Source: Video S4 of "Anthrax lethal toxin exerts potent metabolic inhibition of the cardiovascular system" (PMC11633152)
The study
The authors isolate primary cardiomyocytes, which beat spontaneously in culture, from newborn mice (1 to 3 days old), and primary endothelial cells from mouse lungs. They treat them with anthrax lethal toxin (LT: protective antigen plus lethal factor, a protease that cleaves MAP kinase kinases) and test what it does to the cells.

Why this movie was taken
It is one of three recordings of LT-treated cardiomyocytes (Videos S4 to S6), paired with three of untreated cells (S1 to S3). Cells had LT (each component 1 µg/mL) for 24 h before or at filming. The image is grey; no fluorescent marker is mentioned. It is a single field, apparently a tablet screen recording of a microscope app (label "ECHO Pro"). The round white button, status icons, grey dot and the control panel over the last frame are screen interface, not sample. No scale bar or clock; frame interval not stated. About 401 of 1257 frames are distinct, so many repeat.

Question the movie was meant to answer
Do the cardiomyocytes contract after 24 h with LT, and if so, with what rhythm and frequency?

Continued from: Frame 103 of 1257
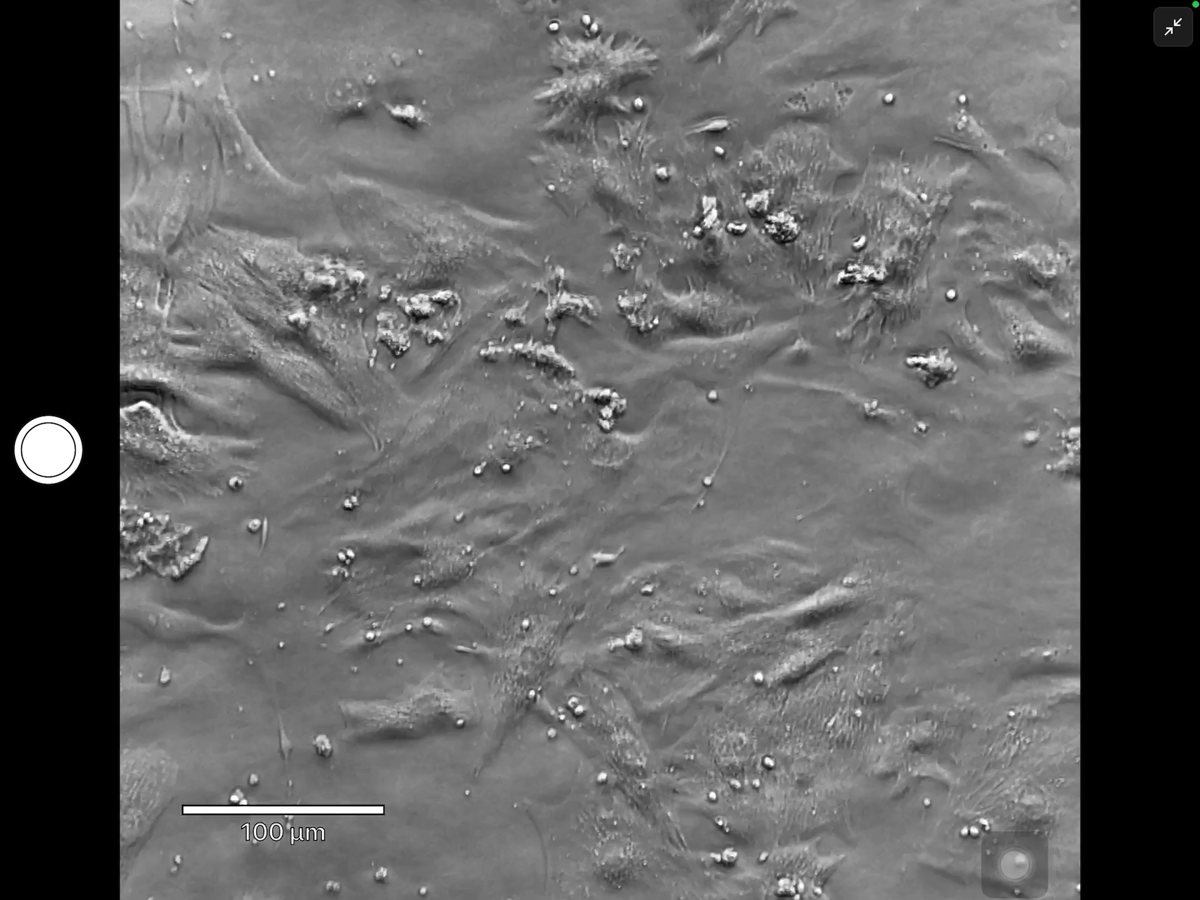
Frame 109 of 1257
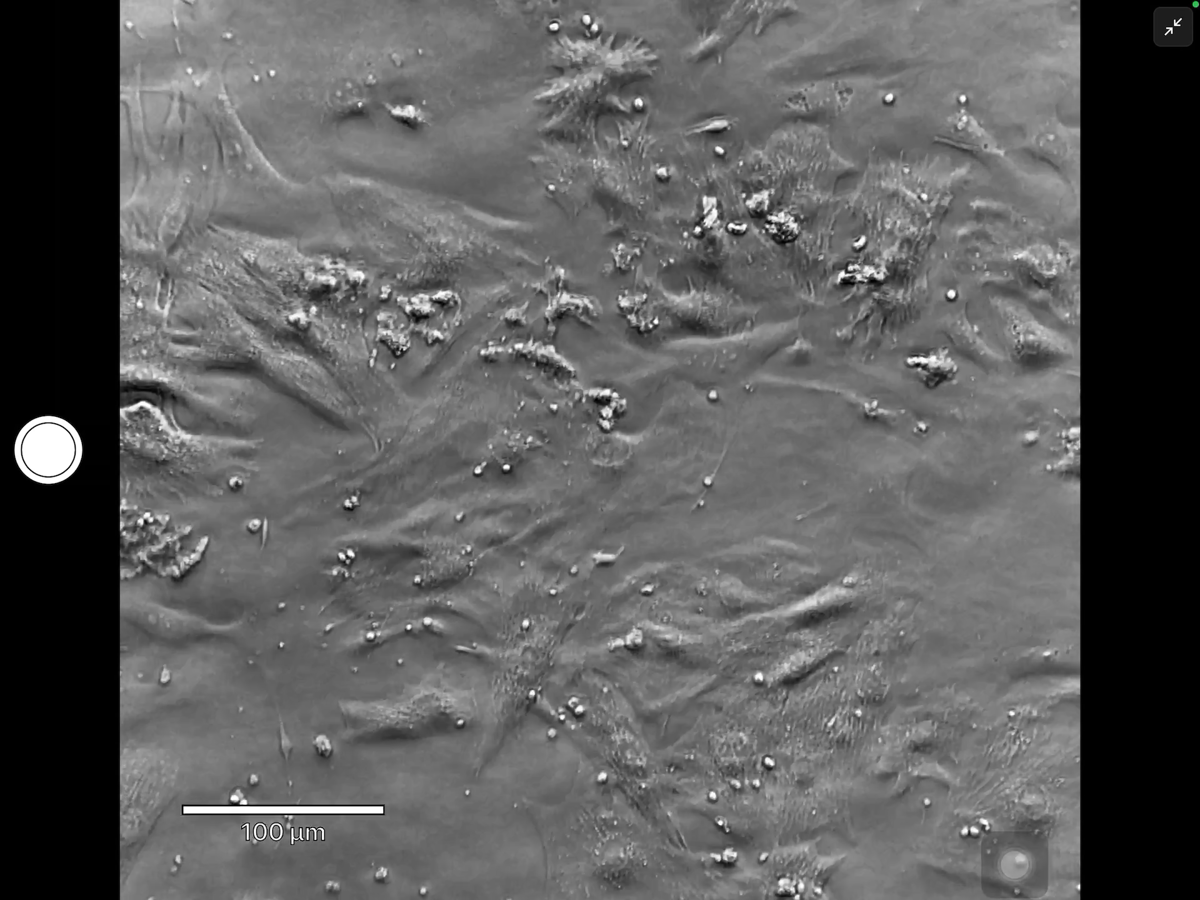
The spiky, feathered cell probably twitches again around frames 106 to 109: its ridged middle shifts by roughly half a micrometre while its tips stay put. The movement is confined to this one cell, about 55 µm across, so excitation or calcium release is not spreading to the rest of the muscle, either because contact is poor or because the event is too weak to bring neighbours to threshold.

The remaining cells are quiet. The ridged group's tapered tips, the slender spindle cell beside the smooth area and the attached debris keep their positions and spacing, with no shared pull. This short stretch fits a pause in coordinated beating, and says nothing firm about the toxin.

Long curved margins and shallow folds stand out better in the smooth areas on the right and near the bottom of the sheet. They strengthen the earlier reading that very thin, spread cells, probably non-muscle, cover at least part of this ground and could link the ridged groups mechanically or electrically.

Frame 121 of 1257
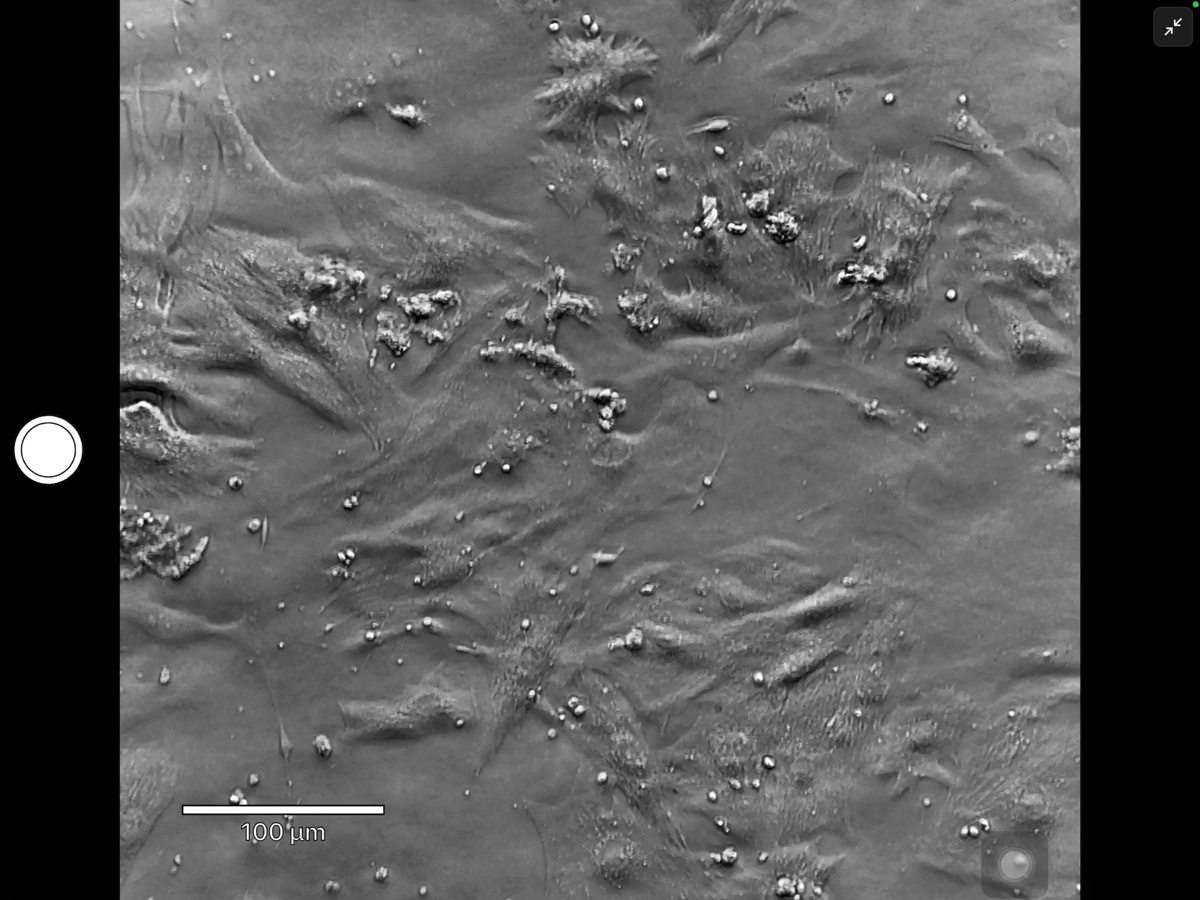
The sheet rests, and the spiky cell settles back from its small local twitch by about frame 115. Along the left edge, the thick cell with the raised margin keeps its finger-like extensions at the same length, and the long ridged cell nearby keeps its tapered tip in place. Debris on the sheet also holds its spacing, so no coordinated shortening or passive tug is present. The clear view still probably totals under two seconds at an ordinary video rate, so a long pause between coordinated beats remains as plausible as lost pacemaking or coupling.

Sharper contrast, an imaging change, reveals more of the resting anatomy. An oval outline a little under 20 µm long now stands out below the central clumps. It is probably the nucleus of a very flat cell, which would again support thin cells covering some of the apparently smooth ground. An intact-looking outline does not prove that the cell is alive or excitable.

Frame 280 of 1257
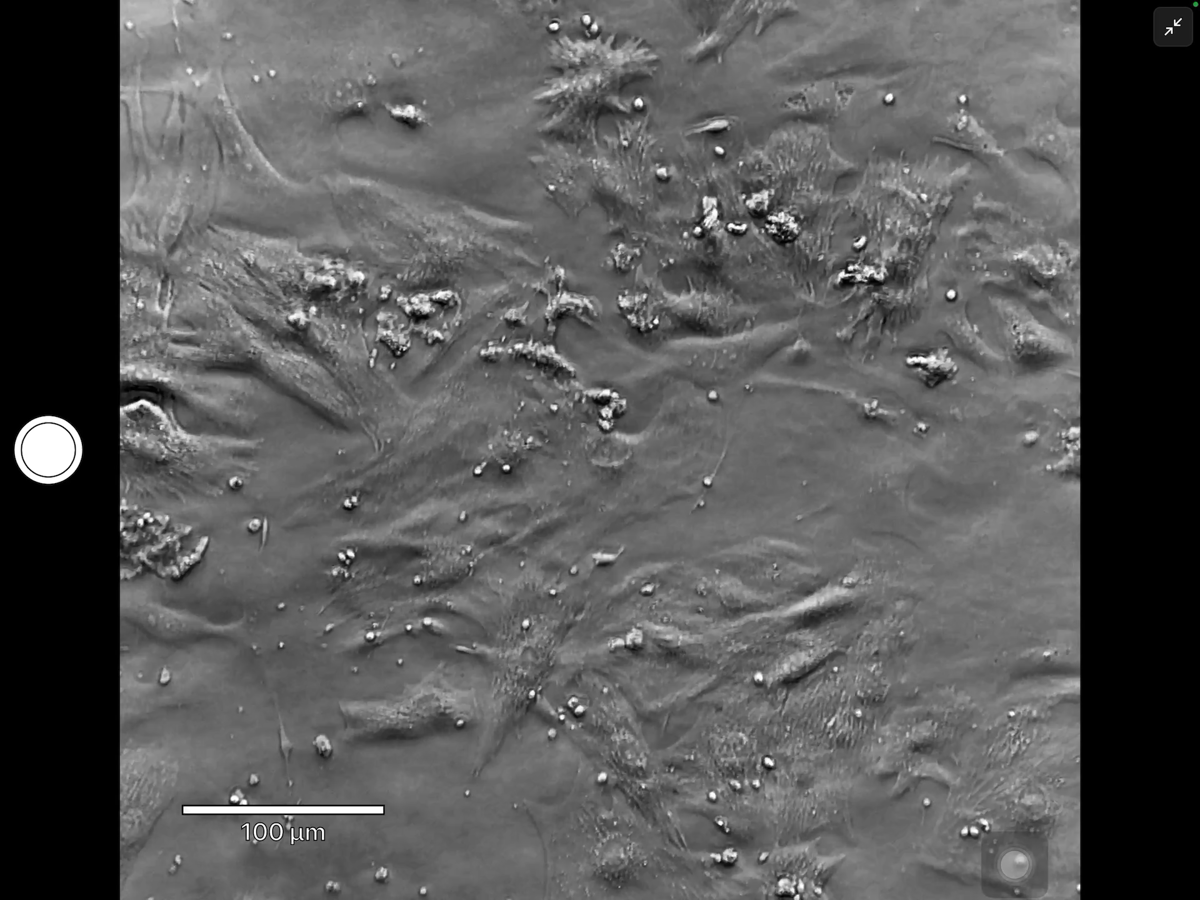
The cardiomyocytes are alive, excitable and able to contract, but they fire only sparsely. Two local twitches come first: a patch in the lower right of the sheet shortens by about 1 µm around frames 154 to 157, and the ridged group beside the left-hand clumps is pulled by somewhat less around frames 229 to 238. In each case only that patch moves, so excitation or calcium release starts locally and fails to spread.

A coordinated beat then runs through the sheet around frames 262 to 275. The raised-margin cell's rim rises by about 2 µm, the ridged group is drawn about 1 µm toward the left edge, and the lower-right and feathered groups move at nearly the same time, about 0.3 mm away. Such joint movement fits electrical spread through gap junctions. Most groups relax within about ten frames, and the rim falls back quickly and then creeps, still not quite at rest at frame 280. This beat may look slow because part of the recording seems to play at about half speed.

Pacemaking, calcium release, myofibrils and coupling therefore all still work after 24 h of toxin, while the long rests around one coordinated beat suggest that the pacemaker drive is weak.

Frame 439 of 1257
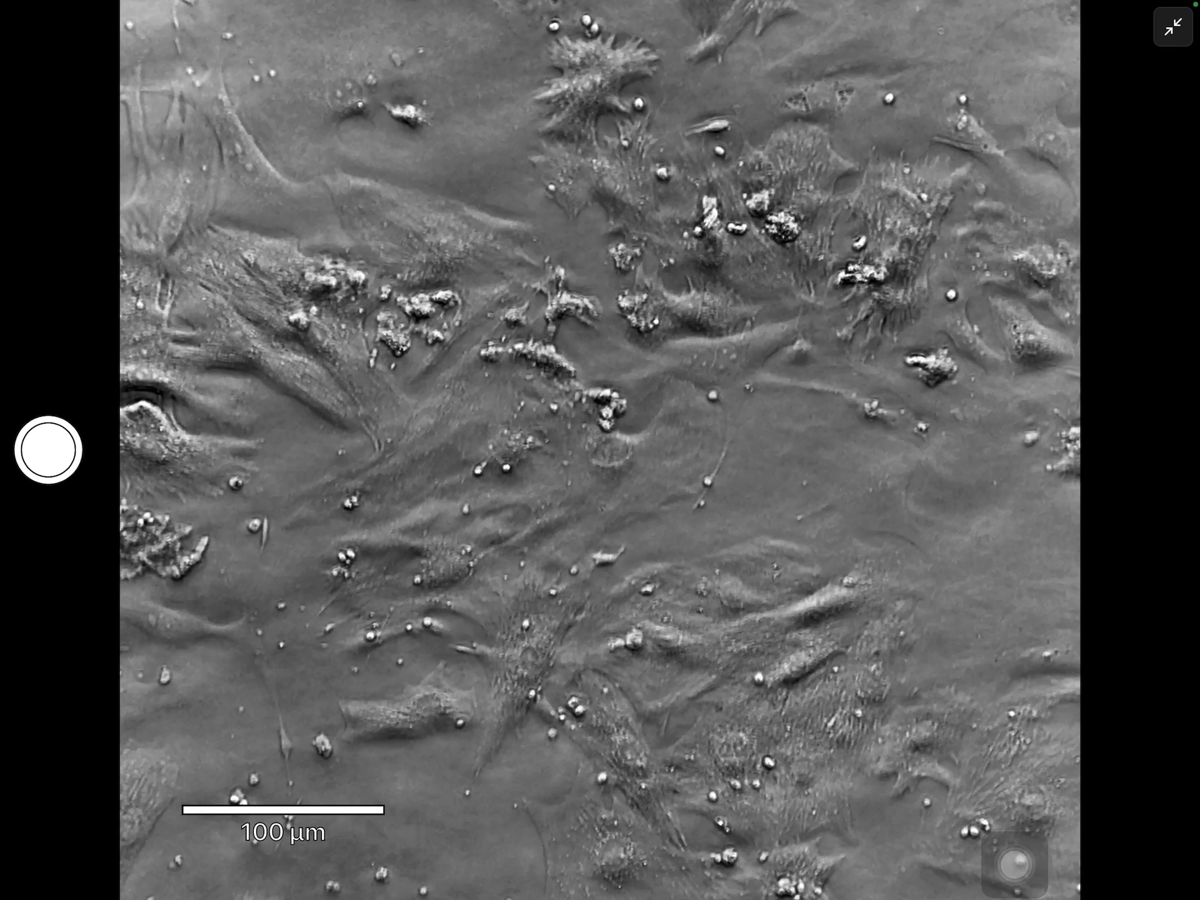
The muscle rests, then beats together once more. After the previous beat the raised-margin rim is still creeping back until about frame 310 to 330, then the sheet lies still apart from a twitch confined to the spiky cell around frame 379. At about frame 412 a second coordinated beat begins: within three frames the rim rises about 2 µm, the ridged group is pulled about 1 µm toward the left edge, and the lower-right group moves by about 0.6 µm.

Muscle groups some 0.3 mm apart start within those three frames. At an ordinary video rate that is far faster than a calcium wave creeping from cell to cell, so electrical excitation is probably crossing the sheet through gap junctions, perhaps partly through the flat cells between the groups. Relaxation takes about five frames in most places, but the rim keeps a slow tail for tens of frames, as expected if calcium removal or elastic recoil is slow there.

About 145 frames separate the two coordinated beats, so contraction is intact and coupled but infrequent. The forked tip, loose debris and most flat cells stay put, which rules out a whole-field shift.

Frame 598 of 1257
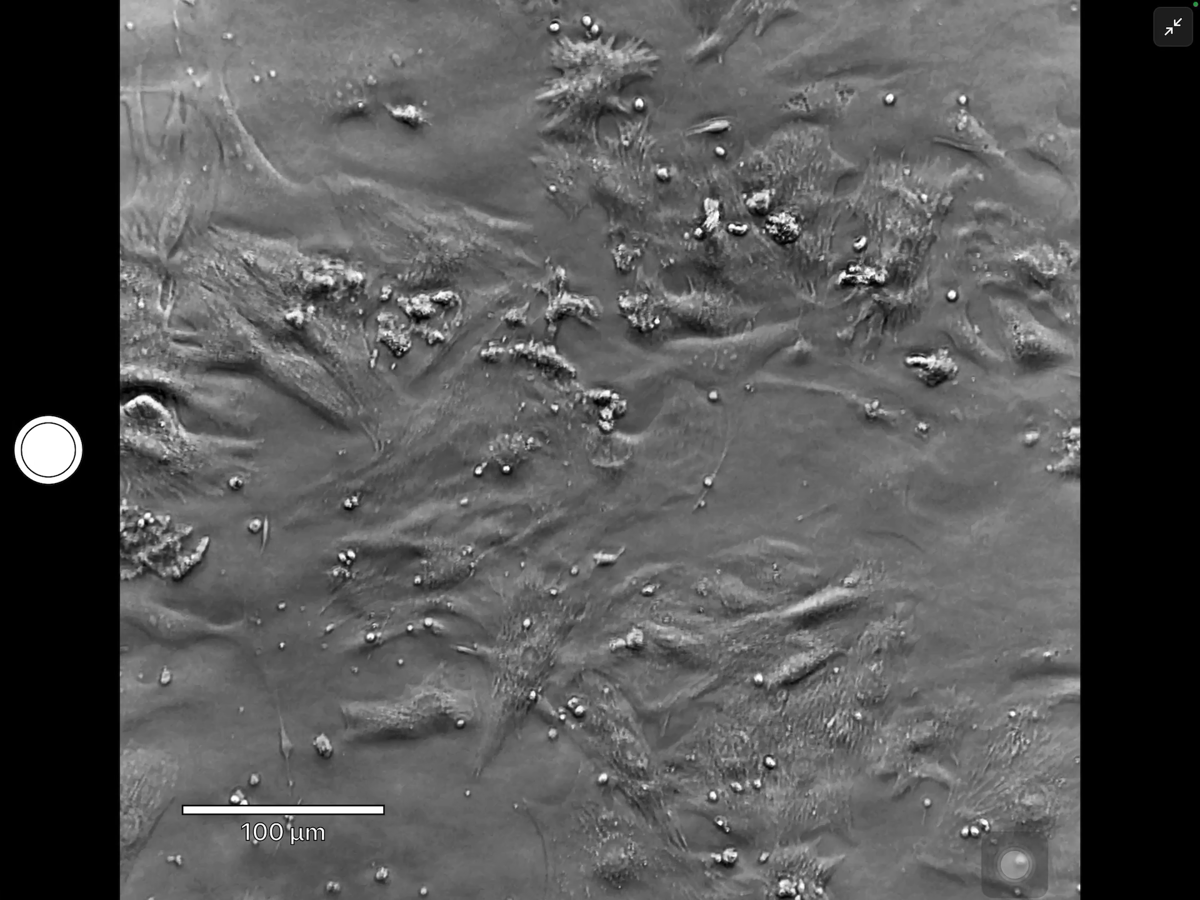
The culture switches from near silence to sustained beating. After about 100 frames without a coordinated beat, the muscle contracts at frames 517 to 520 and then keeps going: about eight beats by frame 598, roughly one every 11 frames (near 2.7 per second if the file runs at 30 frames per second). The raised-margin rim, the ridged group, the feathered cells and the lower-right group move in step, so one source is probably driving them through coupled cells. Frame 598 falls near a contraction.

An abrupt start at nearly full rate suggests that a pacemaker site crossed its firing threshold or that a blocked path began to conduct, not that contractile force slowly recovered, because the earlier single beats were already about as large. What triggered it cannot be seen.

The cells on the left stop relaxing fully. The rim is displaced again before its slow tail has ended, so it stays shifted by a micrometre or more between many beats; a shorter rest leaves less time for calcium removal and recoil. The lower-right group does return to its resting place. The spiky cell begins to quiver out of step with the rest.

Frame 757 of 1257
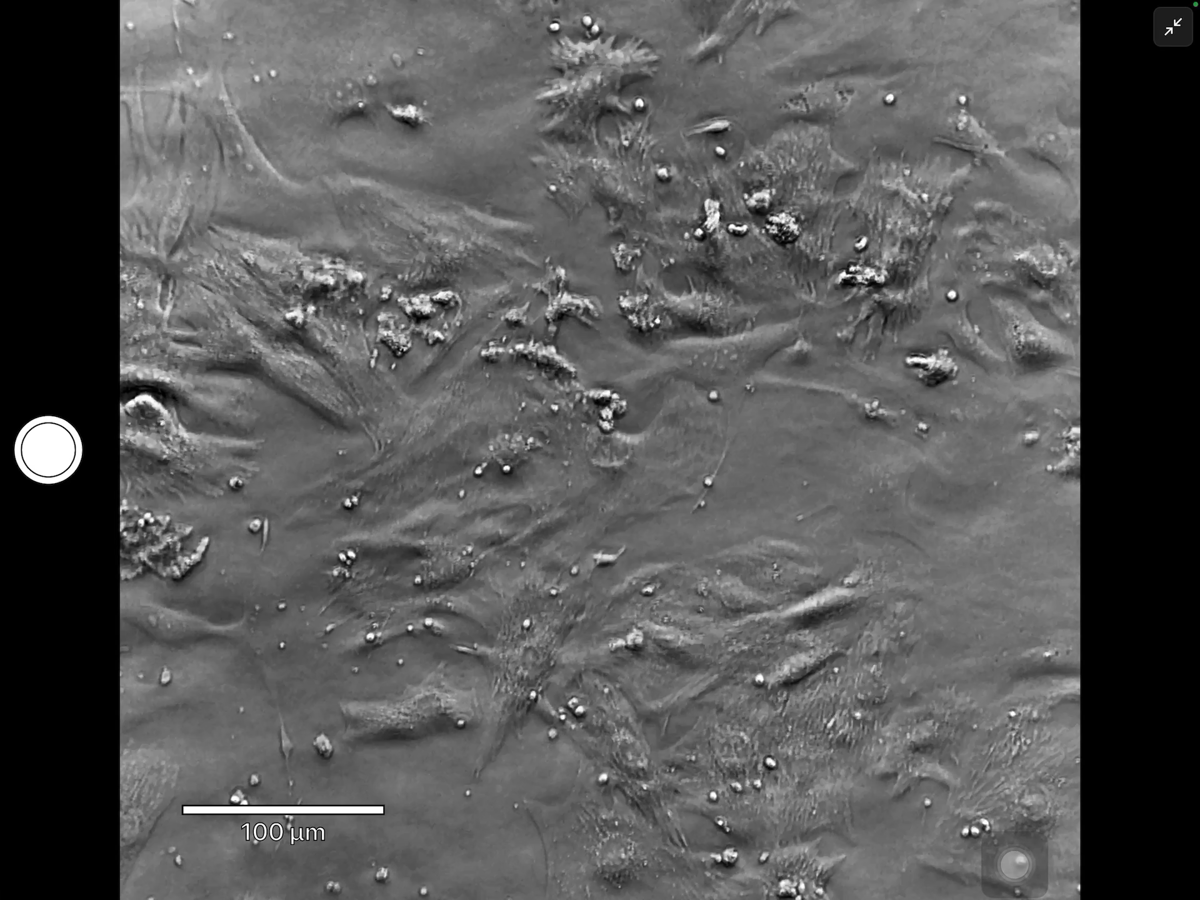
The muscle beats steadily through this whole interval: about 15 coordinated contractions, one every 10 frames with little variation (about 3 per second at 30 frames per second). The raised-margin cell, ridged group, lower-right group and feathered cells share the rhythm with no lag that can be resolved, so the sheet is acting as a coupled network and not as independent clusters.

The rhythm is a little faster than in the first beats of the run. The ridged group is pulled about 1.5 µm toward the left edge at its peaks, and both it and the raised-margin rim remain partly displaced between most beats. This fits a raised resting tension when beats come faster than these cells can relax, though passive stretch of a slow, soft neighbour could look the same.

The spiky cell does not share the rhythm. Its interior shifts and ripples irregularly while its spiky tips remain fixed, which could be local calcium waves in a poorly coupled or calcium-overloaded muscle cell. Loose debris on bare ground and most flat cells hold still, so the movements come from muscle.

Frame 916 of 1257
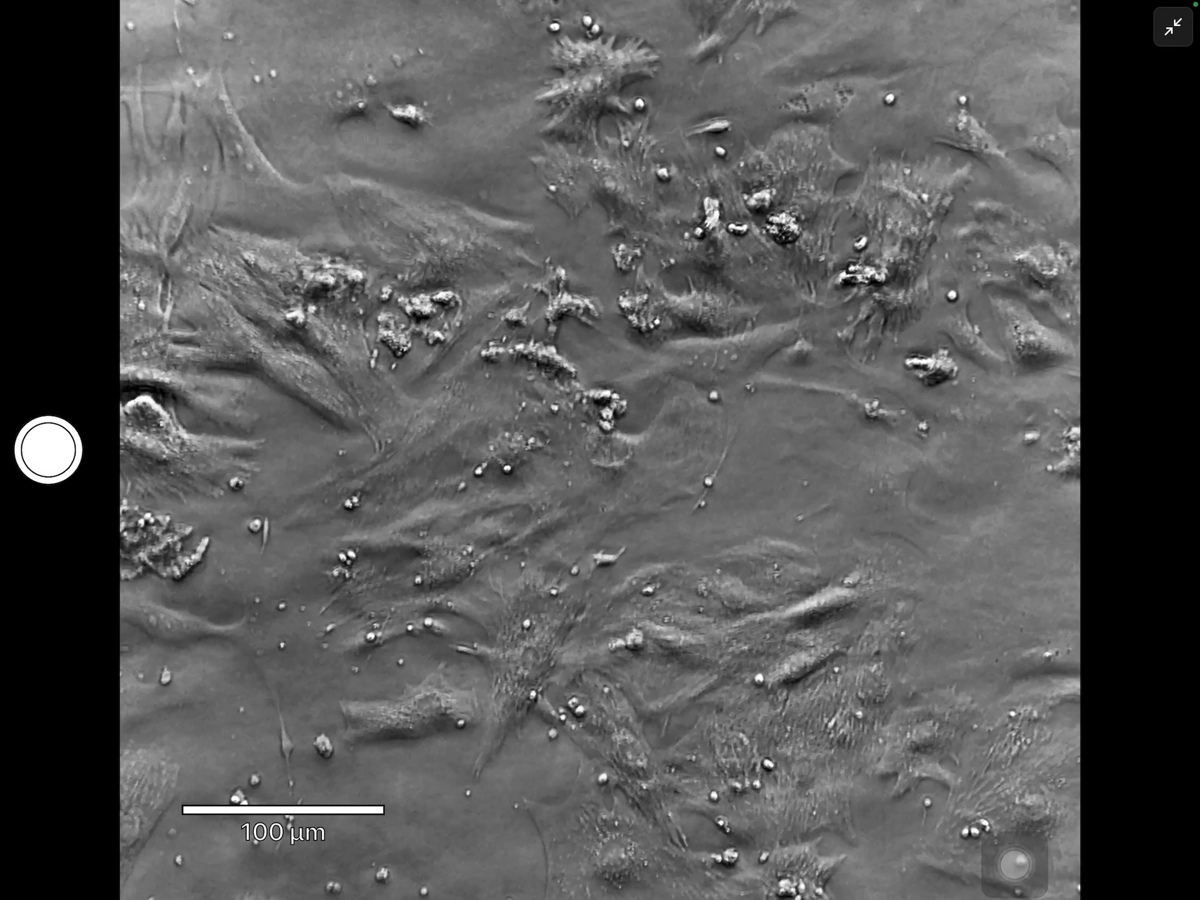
Coordinated beating continues without a missed beat that I can resolve: about 15 contractions, one every 11 frames. The rhythm has slowed slightly since the previous interval but stays even, so the pacemaker source and the coupling between groups are both stable over this stretch.

The left side changes. The ridged group's pull toward the left edge deepens to about 2 µm, and it comes close to its resting position only on scattered beats, for example near frames 787, 820 and 862, while the lower-right group relaxes fully each time. Incomplete relaxation is therefore local, probably slow calcium removal or a mechanical pull between neighbouring left-hand cells and not a fault of the whole sheet. It stops well short of contracture, because the cells still shorten and lengthen on every cycle.

The spiky cell goes on quivering out of step. About a quarter of the textured part of the sheet moves measurably; the flat cells and loose debris do not, so they are either non-muscle or too weakly attached to the muscle to be tugged.

